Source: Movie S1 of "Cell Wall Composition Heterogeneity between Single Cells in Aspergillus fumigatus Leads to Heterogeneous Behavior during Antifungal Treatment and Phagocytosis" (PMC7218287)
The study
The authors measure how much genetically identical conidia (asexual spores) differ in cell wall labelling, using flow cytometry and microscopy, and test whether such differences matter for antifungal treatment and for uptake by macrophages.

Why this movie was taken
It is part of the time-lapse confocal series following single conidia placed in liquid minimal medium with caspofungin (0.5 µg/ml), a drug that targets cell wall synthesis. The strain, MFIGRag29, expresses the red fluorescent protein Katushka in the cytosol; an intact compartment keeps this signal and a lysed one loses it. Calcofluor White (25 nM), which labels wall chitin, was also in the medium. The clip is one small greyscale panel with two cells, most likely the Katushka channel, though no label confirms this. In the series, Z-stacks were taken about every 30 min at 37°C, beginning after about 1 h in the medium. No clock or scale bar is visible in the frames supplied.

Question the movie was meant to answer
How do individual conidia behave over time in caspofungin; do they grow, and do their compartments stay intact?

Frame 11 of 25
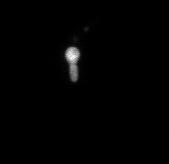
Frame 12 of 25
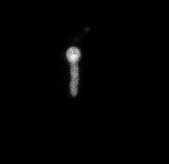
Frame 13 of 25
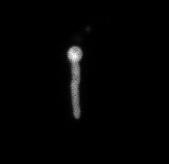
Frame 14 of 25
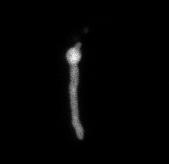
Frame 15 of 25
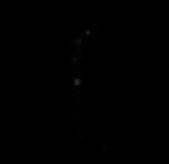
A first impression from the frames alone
A second projection appears at the opposite pole one frame before the whole germling empties. Seen: the pole is smooth in frame 13. In frame 14 it bears a narrow projection about half a spore width long while spore and main tube are still full, and in frame 15 the whole cell is empty. Known: Aspergillus can germinate from two poles, and caspofungin weakens young wall. Inference: a new tube opened a second weak site, or weakened wall was already blebbing, or a failing main apex caused secretion to be redirected to the other pole. If the order recurs, such a projection could warn of imminent lysis. One cell with sparse sampling cannot show that the two events are linked.

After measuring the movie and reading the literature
A late second germ tube before bursting
In one drug-treated mould germling a real, ordinary-looking second outgrowth appeared one frame before the whole cell emptied, but in the three treated movies lysis followed within one frame of only two of six such outgrowths, too few to show any link.

What cannot be tested comes first. Frames are 34 min apart, septa and wall are not visible, and the control stops at frame 12. Cause, and the place of the breach, stay untested.

The outgrowth itself is seen. Through frames 11 to 13 the free pole follows a circle to within about 1 px; in frame 14 it rises 6 to 6.5 px, and in frame 15 spore, tube and outgrowth are dark. It is several times brighter than the emptied neighbour's remnant beside it, so it belongs to the living cell.

It looks like a young germ tube, close in width and brightness to 11 young-tube measurements from treated and untreated cells, though one time point cannot show growth. In published untreated cultures in minimal medium, nearly all conidia have two or three tubes by 16 h. Against simple ordinary timing, neither of the two control cells here has a second tube at 67 or 85 px, whereas this cell had one at 76 px.

Does a new outgrowth foretell lysis? In these four treated cells there is no demonstrated link. Three of four first lyses came with a single tube. Lysis followed the next interval after two of six later outgrowths and after five of thirty other intervals (p = 0.57). The direction is upward, the numbers are small and the intervals are not independent, so a moderate link remains possible. In Movie S3 the one comparable nub survived while the longest tube emptied, so there the new site was not the breach.

The main tip advanced about 20 px up to frame 14, so no stall is seen. From frame 15 a faint patch lies 24 px from the last main tip, above a null drawn from empty field (1.93 against 0.65), absent before and at a mirrored place. A test straight ahead of the tip found nothing, one other lysis (S2's second) showed no patch above its null, and the second pole is masked by the neighbour's remains. A main-tip breach is therefore a weak inference.

Total emptying has a known explanation: germlings without septa do not regrow once lysed, and the source paper found more survival after septum formation. That this cell lacked a septum is inferred.

The paper uses this movie as an example of lysis after germ tube formation, and what was read does not comment on the outgrowth. The observation stands for one cell; the warning-sign reading is not supported.

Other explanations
(a) The new tube was the fatal weak site, or raised the risk of lysis: about 17%. For: timing here, and 2 of 6 against 5 of 30. Against: 3 of 4 first lyses had no second projection; the S3 nub survived (1 of 1); the visible patch lies off the other end. Not excluded in this cell, because the neighbour's remnant covers that pole.
(b) Wall bleb rather than a tube: about 6%. Against: width 5.0-5.5 px over 10-13 px from the centre and normal brightness. One time point cannot show growth.
(c) Failing main tip with secretion redirected: about 5%. Against: the tip advanced 20 px in frames 13-14 and 22 px in the frame before. A stall shorter than 34 min would be missed, and no polarity marker exists to test it.
(d) Drift, neighbour refilling or display artefact: about 2%. Against: brightness, fitted outline, and the neighbour's residue moving only a few px.

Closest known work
Nearest: PMC7825634 (opened, passages). Same: second and third germ tubes are usual in untreated A. fumigatus in minimal medium. Differs: no drug, no timing against lysis.
PMC12884456 (opened, passages). Same: caspofungin tip lysis, extracellular signal at some lysed tips (4 of 12 in one movie), and no regrowth of lysed germlings lacking septa. Differs: drug perfused onto hyphae; no second-tube-then-lysis count seen.
PMC11069582 (opened, passages): germlings often die by tip lysis in caspofungin; survivors hyperbranch. No order within a cell seen.
PMC4576100 (opened, passages): tip bursting and hyperbranching.
PMC10964416 (opened, passages): septation mutants are echinocandin-hypersusceptible.
PMC13321839 (opened, passages): germling tip lysis.
PMC8809332 (opened): only reference-list hits, not used.
Left as new: only the one-frame order in this cell, which the counts do not support as a rule.

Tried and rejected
Rejected: neighbour refilling, drift and saturation as sources of the projection. Inconclusive: a nascent bump in frame 13, 0.4 px. Not seen: main-tip slowing before lysis at this sampling. Failed: deposit straight ahead of the main tip, 0; its positive rises in S2 and S3 are small. Mixed: direction-free deposit test, above null at this main tip, below it for S2's second lysis, unusable for S1's upper cell, masked at the second pole. Not runnable: second-tube timing in the control, since S4 stops at frame 12.

